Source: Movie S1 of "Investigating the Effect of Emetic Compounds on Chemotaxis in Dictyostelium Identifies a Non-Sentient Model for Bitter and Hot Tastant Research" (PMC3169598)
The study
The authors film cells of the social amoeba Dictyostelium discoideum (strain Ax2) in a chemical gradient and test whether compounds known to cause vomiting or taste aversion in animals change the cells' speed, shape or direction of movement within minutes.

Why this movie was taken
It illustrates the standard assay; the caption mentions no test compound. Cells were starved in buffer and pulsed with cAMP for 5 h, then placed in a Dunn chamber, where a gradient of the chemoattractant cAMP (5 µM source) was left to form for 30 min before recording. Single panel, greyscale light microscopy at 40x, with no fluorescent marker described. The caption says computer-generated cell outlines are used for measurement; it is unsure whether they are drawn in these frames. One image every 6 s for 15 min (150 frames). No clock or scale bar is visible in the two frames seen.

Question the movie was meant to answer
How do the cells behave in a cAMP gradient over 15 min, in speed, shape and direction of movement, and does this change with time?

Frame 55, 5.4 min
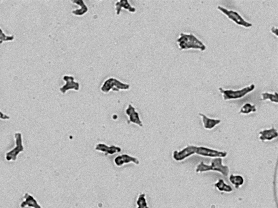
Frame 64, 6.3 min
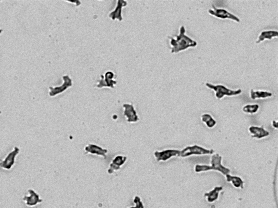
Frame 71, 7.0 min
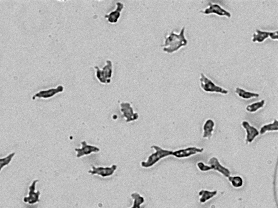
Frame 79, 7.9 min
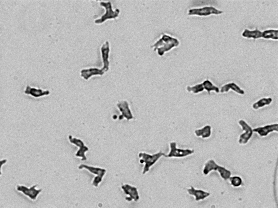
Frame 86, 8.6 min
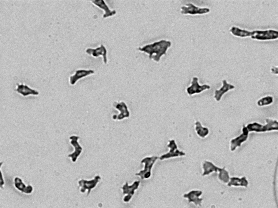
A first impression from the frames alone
The rear product of the fission moves down-gradient for about four minutes. Seen: after the break at 5.1–5.2 min, the small oval rear body shifts slowly but steadily away from the source between 5.4 and about 9.3 min. It covers roughly its own length or a little more, while a neighbour passes it going up-gradient. Its smooth outline and bright internal spot help follow it. During the dumbbell stage (2.1–2.6 min) its forked, front-like end already faced down-gradient. The notes say only that the products became compact. Known: traction-driven separation pulls two halves in opposite directions. Inference: the rear half may keep the polarity it used to pull away, overriding the gradient. It may instead be temporarily unresponsive to cAMP after dividing, lack a nucleus, or be attracted to cells arriving behind it. The path is short and this is one cell.

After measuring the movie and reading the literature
Half of a split amoeba crawls the wrong way
After one amoeba-like body came apart into two pieces in a chemical gradient, the rear piece crawled steadily away from the attractant for about three minutes, roughly along the line of the split, while a neighbour of similar size crawled past it the other way; this was one clear case and its cause is untested.

One clear case: in 1 of 4 thread breaks in this movie, the rear piece crawled down-gradient. The tests that would show why (nucleus, front marker, more fissions) cannot be run on greyscale frames, and the runnable test of continuous polarity came out against it.

Cells in this field crawl leftward, taken as up the cAMP gradient; the legend says left to right, which the pixels and the Methods angle contradict. One body, somewhat larger than the median, becomes a dumbbell with a forked end facing right, draws out a thread and separates at about frames 52-53. It may be one dividing cell or two adherent cells.

The rear piece was tracked in every frame without a swap. From frame 53 to 90 it moves 20.7 px, straightness 0.90, with 5 of 37 steps up-gradient. By frame 93 both ends have advanced more than 20 px. Fixed features stay put. Its gradient score is -17 px; among 15 other track segments the only negative windows, 9 of 396, belong to one merged blob that includes a second dumbbell. The observation is confirmed, but lasts about 3.2 minutes, not four.

Recoil fails: speed peaks almost two minutes after the break. Small size alone is unlikely, since a neighbour of similar area moves past up-gradient. The path (+22 degrees) matches the dumbbell axis (+20 to +24) better than down-gradient (-11 for the field, -21 for the neighbour).

Several measurements weigh against inherited polarity. In frames 37-52 the rear is stationary while the front moves away, so the rear was anchoring, not pulling. Its fork is gone by then. After the break it rounds and slows before elongating. The axis rule fails in the two other breaks that can be judged: one rear partner goes up-gradient, another moves off-axis while touching a cell. The sister is slow as well, so brief loss of steering in both pieces is a serious rival, and attraction to cells outside the frame is untestable.

The control figures (Figs. 1-3) and the text read show no such event. Daughters crawling apart is established. What is left as new is one piece doing so down a cAMP gradient, cause unknown.

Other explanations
1. Brief loss of cAMP steering in both products, direction then arbitrary (about 0.3). For: the sister is slow too, about 11 px up-gradient in 42 frames and 4.7 px/min over its track, which includes some tethered time. Against: straightness 0.90; the front product of another break steered well (9.8 px/min).

2. Fragment without a nucleus or too small to steer (about 0.08). Against: the same-size passing neighbour (121-138 px) moves up-gradient, and the track joining it by position runs at 17.9 px/min; a non-fission cell of 142 px at 10.9. The rear, at 98-107 px in the thread stage, is slightly smaller than all of these. Nucleus not visible.

3. Attraction to cells off the right edge (about 0.12). For: it meets an arriving cell at frames 93-99. Against: none is visible ahead in its fastest phase. Cells outside the frame are untestable.

4. Escape from the wound at the broken thread (about 0.05; behaviour). Against: peak speed about 2 min after the break; the sister does not speed away.

5. Recoil, drift, swap (<0.02): excluded.

6. Origin: two adherent cells parting rather than one cell dividing (about 0.35, independent of the above). Outline is continuous in frames 1-13, but area about 240 px is near the 75th percentile, so a doublet fits.

7. Gradient reversed: the S1 legend says left to right, but bulk flow is leftward and Methods gives about -50 deg. Taken as a caption error; the gradient itself is not visible.

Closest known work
Nearest opened: PMC9895069 (passages). Same: Dictyostelium daughter halves migrate in opposite directions, and a dividing cell is treated as two connected migrating cells. Differs: wounding study; the passages read have no cAMP gradient and no post-separation track against one. What is left as new: one product going down a cAMP gradient for about 3 min after separation, one case.

PMC2645504 (opened, passages): cytokinesis B/C and cytofission model, halves crawl apart leaving a thin cable. Differs: spontaneous movement.

PMC12824319 (opened, passages): giant multinucleate cells still chemotax; no reverse-moving fission product in the passages read.

PMC4552846 (abstract only): cut anucleate fragments bleb. PMC6562445 (abstract only): midwife cells in cytokinesis.

No matching report found, but the search covers titles and abstracts of open papers, and a search for work on wave-driven fission of motile cells returned nothing relevant.

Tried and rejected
Identity swap, drift and jitter, recoil: rejected. Small size alone: weakened by similar-sized cells going up-gradient. A general rule for rear products: rejected, 1 of 4 breaks. Visible pulling by the rear before the break: not supported, it was stationary. A check segmentation merged neighbours and was dropped. Automatic linking failed for the early lower pair and the second dumbbell's rear, so these are by eye. Not run: a chance estimate for the axis match, which one event cannot give.

